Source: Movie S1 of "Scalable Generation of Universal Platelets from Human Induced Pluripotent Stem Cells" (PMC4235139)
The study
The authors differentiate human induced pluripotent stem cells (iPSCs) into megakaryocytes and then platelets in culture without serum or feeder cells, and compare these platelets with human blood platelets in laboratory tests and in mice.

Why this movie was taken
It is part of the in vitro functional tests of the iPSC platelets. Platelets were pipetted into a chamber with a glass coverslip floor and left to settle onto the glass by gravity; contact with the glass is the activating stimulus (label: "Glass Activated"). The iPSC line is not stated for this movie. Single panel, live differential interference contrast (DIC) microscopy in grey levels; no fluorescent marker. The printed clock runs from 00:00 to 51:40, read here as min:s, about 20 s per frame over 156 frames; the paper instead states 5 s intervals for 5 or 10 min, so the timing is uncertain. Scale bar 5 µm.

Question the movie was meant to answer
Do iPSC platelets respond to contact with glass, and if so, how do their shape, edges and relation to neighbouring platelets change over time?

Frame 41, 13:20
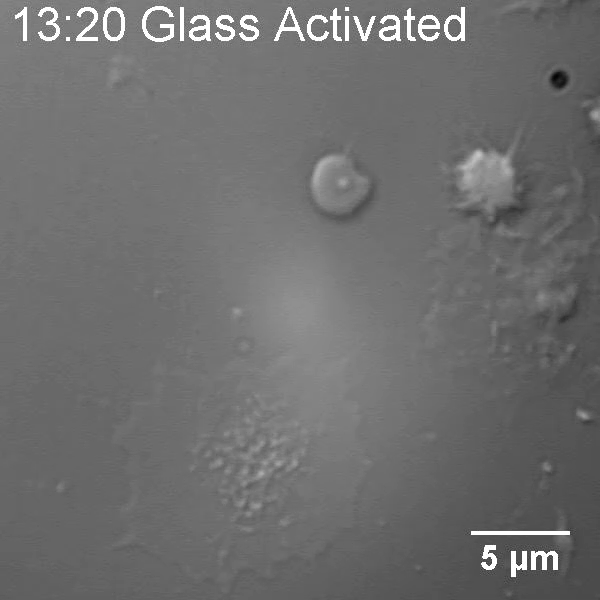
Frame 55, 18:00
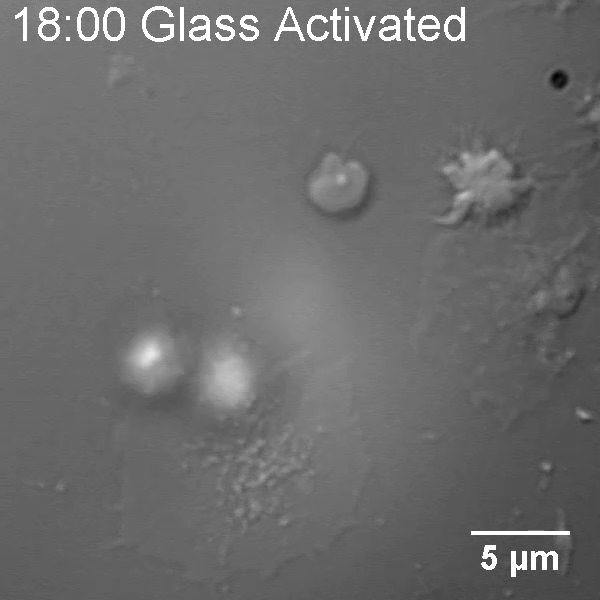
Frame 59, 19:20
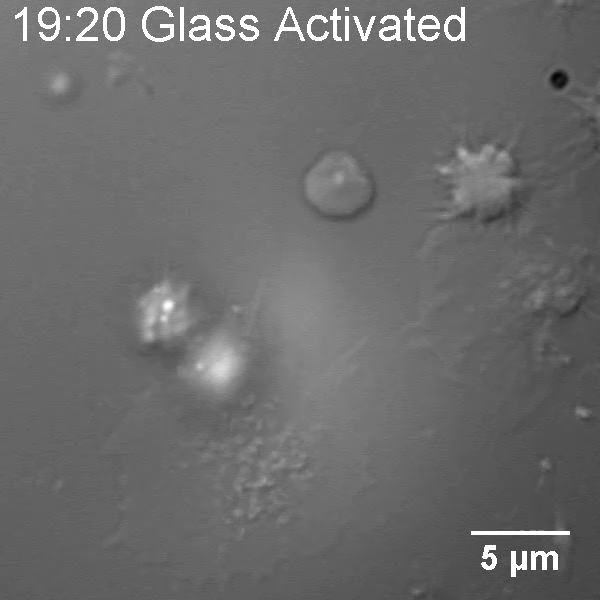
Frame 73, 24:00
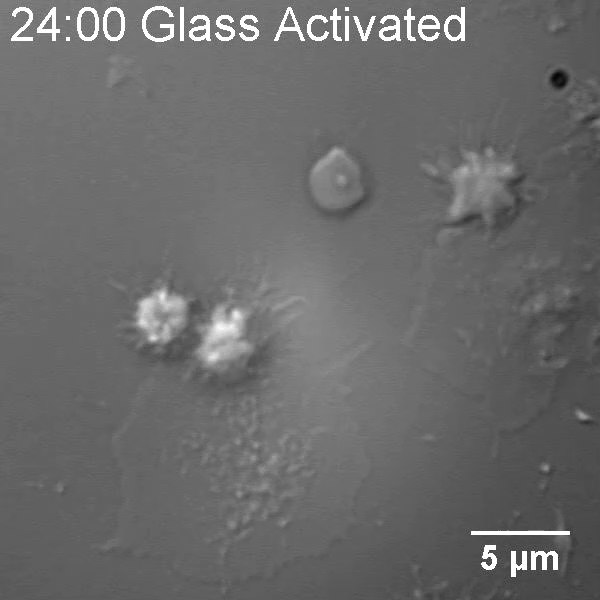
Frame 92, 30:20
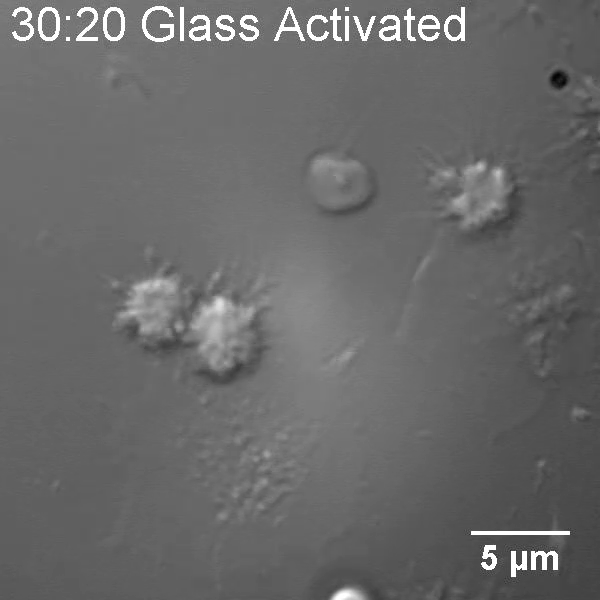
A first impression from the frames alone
A smooth platelet changes outline for over 40 clock minutes without spreading. Frames: the body stays about 3 µm wide and smooth. It moves repeatedly between round, notched, heart-shaped, teardrop, square and oval outlines, while one thin filament keeps its direction from about 13:00 to 33:00. No spike crown or lamella is visible. Known: glass contact normally drives blood platelets through filopodia to spreading. Inference: cortical contraction may be uncoupled from adhesion and protrusion. Alternatively, a rigid cup-shaped body may be rocking or rotating on a one-point tether, which would give the same outlines without remodelling. The background explains neither a sustained smooth state nor such long shape cycling.

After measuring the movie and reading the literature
A smooth body reshapes without spreading on glass
One smooth, platelet-sized body settled on glass and kept changing its outline to the end of the movie while held in one place, neither spreading nor growing spikes; a stiff flat shape turning or tilting cannot explain it, but its identity and the cause are unknown.

Platelets that touch glass usually throw out filopodia and then flatten. One smooth body in this movie, landing at frames 24-27, does not. Three things could not be tested: whether it is a platelet, whether it uses active force, and whether it is a rigid cup tumbling in three dimensions. The count is one body in one movie.

The observation holds. I outlined it in 130 of 130 frames. From frame 40 its area stays near 6.4 µm² with a 7% spread and no upward trend, while the shape moves between disc, notch, heart, teardrop and square. Consecutive outlines overlap by 0.893, against 0.980 when the same frame is refitted with real background noise. A static dot shows drift of only 0.1 pixel. Two corrections: a faint upper lobe appears at frames 104-110, and the third platelet also lacks a broad lamella, though spiky. Only the smoothness stands out.

The main rival was a stiff body moving on a tether. The best in-plane rotation raises overlap only to 0.902, whereas a rigid test rotation is recovered to 0.983. Tilting a flat plate also fails: the best affine match stays below 0.95 in 17 of 24 consecutive pairs and 23 of 24 pairs five frames apart, against 0 of 24 synthetic tilts. An internal spot stays within about 0.2 µm in 59 frames, and 53 of 65 notches lie on the side of the filament. I infer a soft body deforming in place.

Some results point the other way. Area falls slightly with elongation (rho -0.33), 7 of 24 consecutive pairs are affine-matched, and after frame 95 the spot wanders more and inverts contrast. A thick cup rocking on its contact remains possible.

The proposed cause, cortical contraction uncoupled from adhesion, is untested. Shape memory lasts one to three frames without a rhythm, which suits slow deformation if frames are 20 s apart, but the paper states 5 s. A floppy, damaged body cannot be separated from a contracting one.

The paper prints this body in Figure 5B at 08:00-14:00 without comment and describes only spreading, ruffling and tethering. The nearest opened paper, PMC7281675, reports incomplete spreading of blood platelets that do carry filopodia. What is left as new is one smooth iPSC-derived body reshaping at nearly constant area. It is real, modestly interesting and best regarded as a new case of known behaviour.

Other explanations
(1) Rigid three-dimensional cup rocking out of plane about its contact, probability about 0.15. For: area-elongation correlation, spot could be the pivot, later contrast inversion of the spot. Against: in-plane rotation and flat-plate tilt fail; notches open, fill and divide in place (frames 56, 60, 79, 104, 130). Not fully excluded. (2) Passive floppy body (damaged or dying platelet, debris) moved by thermal or fluid motion, about 0.15; a kind of deformation, but not an active one. For: no spikes, no rhythm, net area flat. Against: shape remembered over 1-3 frames; weaker if the interval is 5 s. No test here separates it from active contraction. (3) Not a platelet: cannot be tested; overlaps with the others. (4) Segmentation, drift, focus or compression artefact, under 0.05: noise floor and static dot, except frames 99-112, which were left out of the affine test.

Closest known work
Nearest: PMC7281675 (opened, passages), DIC and IRM of blood platelets: discoid to filopodial to lamellipodial, 5-10 s 'tapping' contacts, common failure on fibrinogen to pass from filopodia to lamellipodia. Same: incomplete spreading, dynamic contact. Differs: those platelets have filopodia. Left as new: one smooth iPSC-derived body reshaping at nearly constant area for 130 frames. PMC5500533 (opened, passages): thrombin-treated spread platelets keep remodelling without area growth, contact-activated ones become steady by about 20 min. Differs: spread cells, thrombin. PMC4552846 (opened, passages): anucleate fragments of Dictyostelium and leukocytes bleb. Differs: cell type, cutting. PMC8982894 (opened, passages): periodic cortical contraction in mouse blastomeres, tested in fragments. Differs: large cells, clear period. PMC8931011 (opened, passages): DIC platelet segmentation; no dynamics in the passages read.

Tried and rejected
First threshold segmentation leaked or lost the low-contrast lower half and was discarded, replaced by polar dynamic-programming contours. First static-dot drift measures used the wrong crop and are void; redone in a check. First spot track jumped to the cell edge after frame 95; only the interior-restricted track is used. Tests for periodicity and travelling notches found no dominant cycle and no net turning (mode phases -0.44 and +0.10 turns). The bright smooth object at the bottom edge is cropped and cannot be a second example. A last literature search was refused at the limit, so absence from print is not claimed.

